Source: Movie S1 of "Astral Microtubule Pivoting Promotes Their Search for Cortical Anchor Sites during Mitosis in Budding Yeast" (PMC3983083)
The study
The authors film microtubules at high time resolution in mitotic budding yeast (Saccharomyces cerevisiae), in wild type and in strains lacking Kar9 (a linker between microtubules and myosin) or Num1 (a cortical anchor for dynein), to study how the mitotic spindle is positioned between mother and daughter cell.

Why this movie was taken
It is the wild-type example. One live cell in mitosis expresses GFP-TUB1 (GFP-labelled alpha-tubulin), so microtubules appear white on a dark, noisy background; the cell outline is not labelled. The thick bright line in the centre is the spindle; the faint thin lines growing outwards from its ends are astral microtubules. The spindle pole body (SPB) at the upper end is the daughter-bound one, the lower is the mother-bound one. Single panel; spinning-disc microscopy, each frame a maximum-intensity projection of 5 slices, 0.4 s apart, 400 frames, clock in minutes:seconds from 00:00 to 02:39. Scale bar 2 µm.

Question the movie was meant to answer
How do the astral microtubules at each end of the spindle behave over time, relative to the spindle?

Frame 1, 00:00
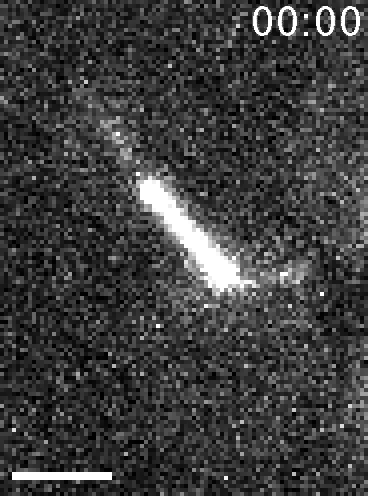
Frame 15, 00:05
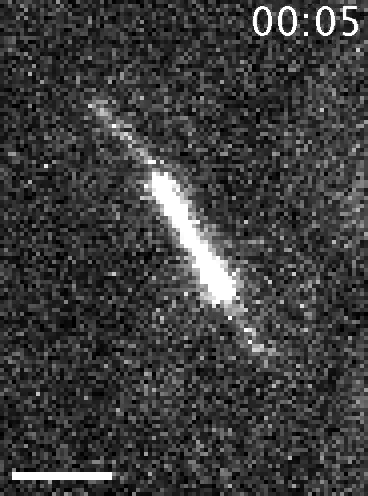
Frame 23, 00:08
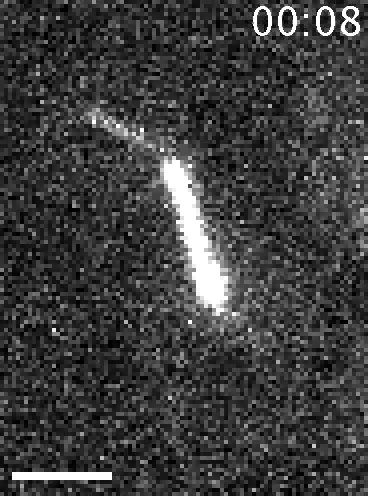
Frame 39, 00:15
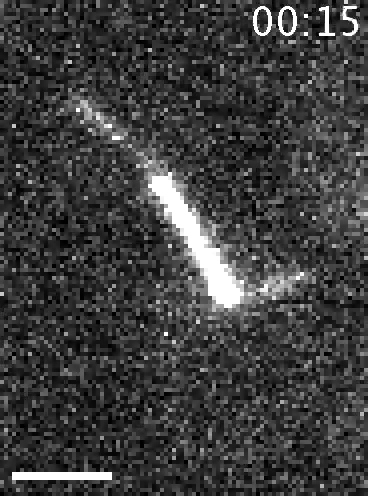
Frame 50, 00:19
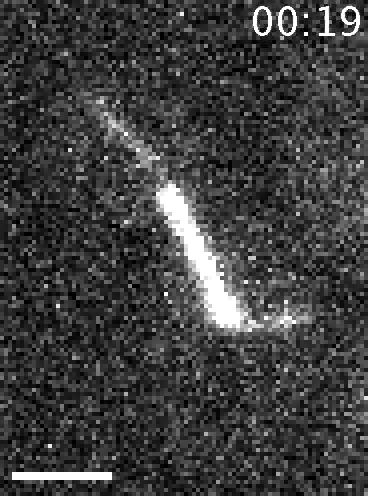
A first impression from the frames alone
The bud-side microtubule changes from constrained to freely pivoting and back as its tip leaves and regains the cortex. Seen: while it is 2-2.5 µm long and ends near the far bud cortex (to about frame 108) it swings little. When it is about 1 µm long and mostly ends inside the bud (about frames 154-290) it flips widely. It becomes constrained again at the lateral cortex (297-331) and at the far cortex (about 358-391). Inference: pivoting may be a search state that ends on capture, with tip contact rather than pole identity setting mobility. Length is confounded with contact, because a shorter rod also pivots more easily by diffusion.

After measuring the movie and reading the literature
Bud-side microtubule swings more when short, unattached
In one dividing yeast cell the bud-side microtubule swings little in the cell while long and touching the cell edge and more once it is short and free, but its length explains the change at least as well as its contact does, so whether contact itself matters stays untested.

The test that would decide this, contacting against free tips of equal length in many wild-type cells, cannot be made with these movies. What follows is one microtubule in one cell, with four other movies for comparison.

Seen: tracking every frame against a bud outline from cytosolic GFP, the microtubule is about 2.3 µm long and ends at the far cortex until about frame 108, shortens to 1.1 µm with its tip 0.7-1.3 µm inside the bud at 154-290, meets the lateral cortex at 297 and the far cortex again from about 340. Lab-frame mobility is 8, then 13-35, then 16, then 3 deg²/s, against a simulated static noise of 6.6 at 1.05 µm and 1.1 at 2.3 µm.

The wording needs correcting. The short phase is mostly a slow drift. Relative to the spindle the first phase is not still (range 64°), and the authors' legend calls it extensive rotation. At the lateral cortex the microtubule turns about 40° and its tip is not anchored. Two abrupt swings, 66° and 42°, come at 1.45 and 1.8-1.9 µm, the second with the tip near the cortex throughout.

Does contact set mobility? Length and contact are bound together (-0.79). Holding length, contact adds 0.10 or 0.004; with the jumps removed it adds 0.23 or 0.60 in 11 or 6 windows, length remaining stronger. In wild-type Movie S4 one contacting episode at 1.23-1.45 µm is nearly still in 3 of 3 windows, against 54-72 deg²/s in 3 of 3 free windows at 1.04-1.15 µm here. But 2 of 2 later S4 windows near the cortex are very mobile (86-87), though shorter, and some num1Δ and kar9Δ windows away from the outline are quiet. Contact 'rather than pole identity' is contradicted by the paper's Table 1, where the two poles differ at equal length.

The paper already has falling mobility with length (Fig 3A), a search-and-capture model (Fig 5), and a legend noting more rotation later on the daughter side. The nearest other work, PMC6080947, reports held and sweeping plus ends. What is left is a contact effect at equal length, resting on one episode with evidence on both sides. Mechanism is untested. I rate this as an ordinary example of known behaviour, with low interest.

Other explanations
1. Length alone (about 25%). For: the partial correlations above; the thermal formula falls about nine-fold from 1.06 to 2.33 µm; paper Fig 3A. Against: S4's quiet 1.23-1.45 µm microtubule; the 42° swing at 1.8-1.9 µm.

2. Tip contact rather than pole identity sets mobility, as the first reader inferred (about 10%). For: 340-391 and S4 225-385. Against: contacting 297-331 still moves and is not anchored (20-frame windows about 23 deg²/s, against 30 for a free 1.44 µm window); S4 windows at 641 and 691, tip 0.21-0.23 µm from the outline, have 86-87 deg²/s at 0.82-0.93 µm, though they count as free at a 0.2 µm cut-off; S3 window 465, 0.22 µm away, has 49; S3 windows 567 and 685, 0.6-0.7 µm away, are quiet (3.4-3.6; faint, num1Δ, possibly at the neck); S5 windows 205-273, about 1.3 µm away, have 4.6-8.9 (kar9Δ). 'Rather than pole identity' is contradicted in wild type by the paper's Table 1: at equal length 27.3 (daughter) against 13.5 deg²/s (mother), and 28.4 against 5.2 with n=2.

3. Tracking or projection artefact (about 5%). Static noise is too small and the drift and jumps are visible. Out-of-plane tilt is not excluded.

4. In S4, stillness due to the short spindle and the SPB at the neck rather than contact: not excluded.

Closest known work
PMC3983083 (source, opened): nearest. Same cell, length-dependent pivoting, search-then-capture model. Left over: mobility split by tip contact at equal length.
PMC4127178 (opened, passages): review stating that pivoting promotes cortical capture in the bud; no measurement by contact in the passages read.
PMC6080947 (opened, passages): tracks plus ends at the bud tip, attachment lasting 111 s against 298 s in a dynein motor mutant, and plus ends sweeping along the bud tip when Num1 anchoring is lost. Same idea of held against sweeping tips; differs in having no angular mobility at matched length, in 5-10 s imaging and in mutant backgrounds.
Older yeast microtubule-cortex studies were searched for and not returned; they may already describe this, so novelty is uncertain.

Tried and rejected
First SPB finder slid into the microtubule at 200-290 and gave false angles (to 111°) and overlong lengths; replaced. Automatic length-binned D across whole other movies was rejected because the tracker jumped to other structures; hand-chosen stretches used instead. Contact cut-off varied at 0.2, 0.3 and 0.5 µm: S4's quiet windows stay contacting at all three, its 641 and 691 windows are contacting at 0.3 and 0.5 only. Tip arc diffusion did not separate epochs consistently. An earlier 84° figure for the first jump used a single outlying frame; the 3-frame median gives 66°.

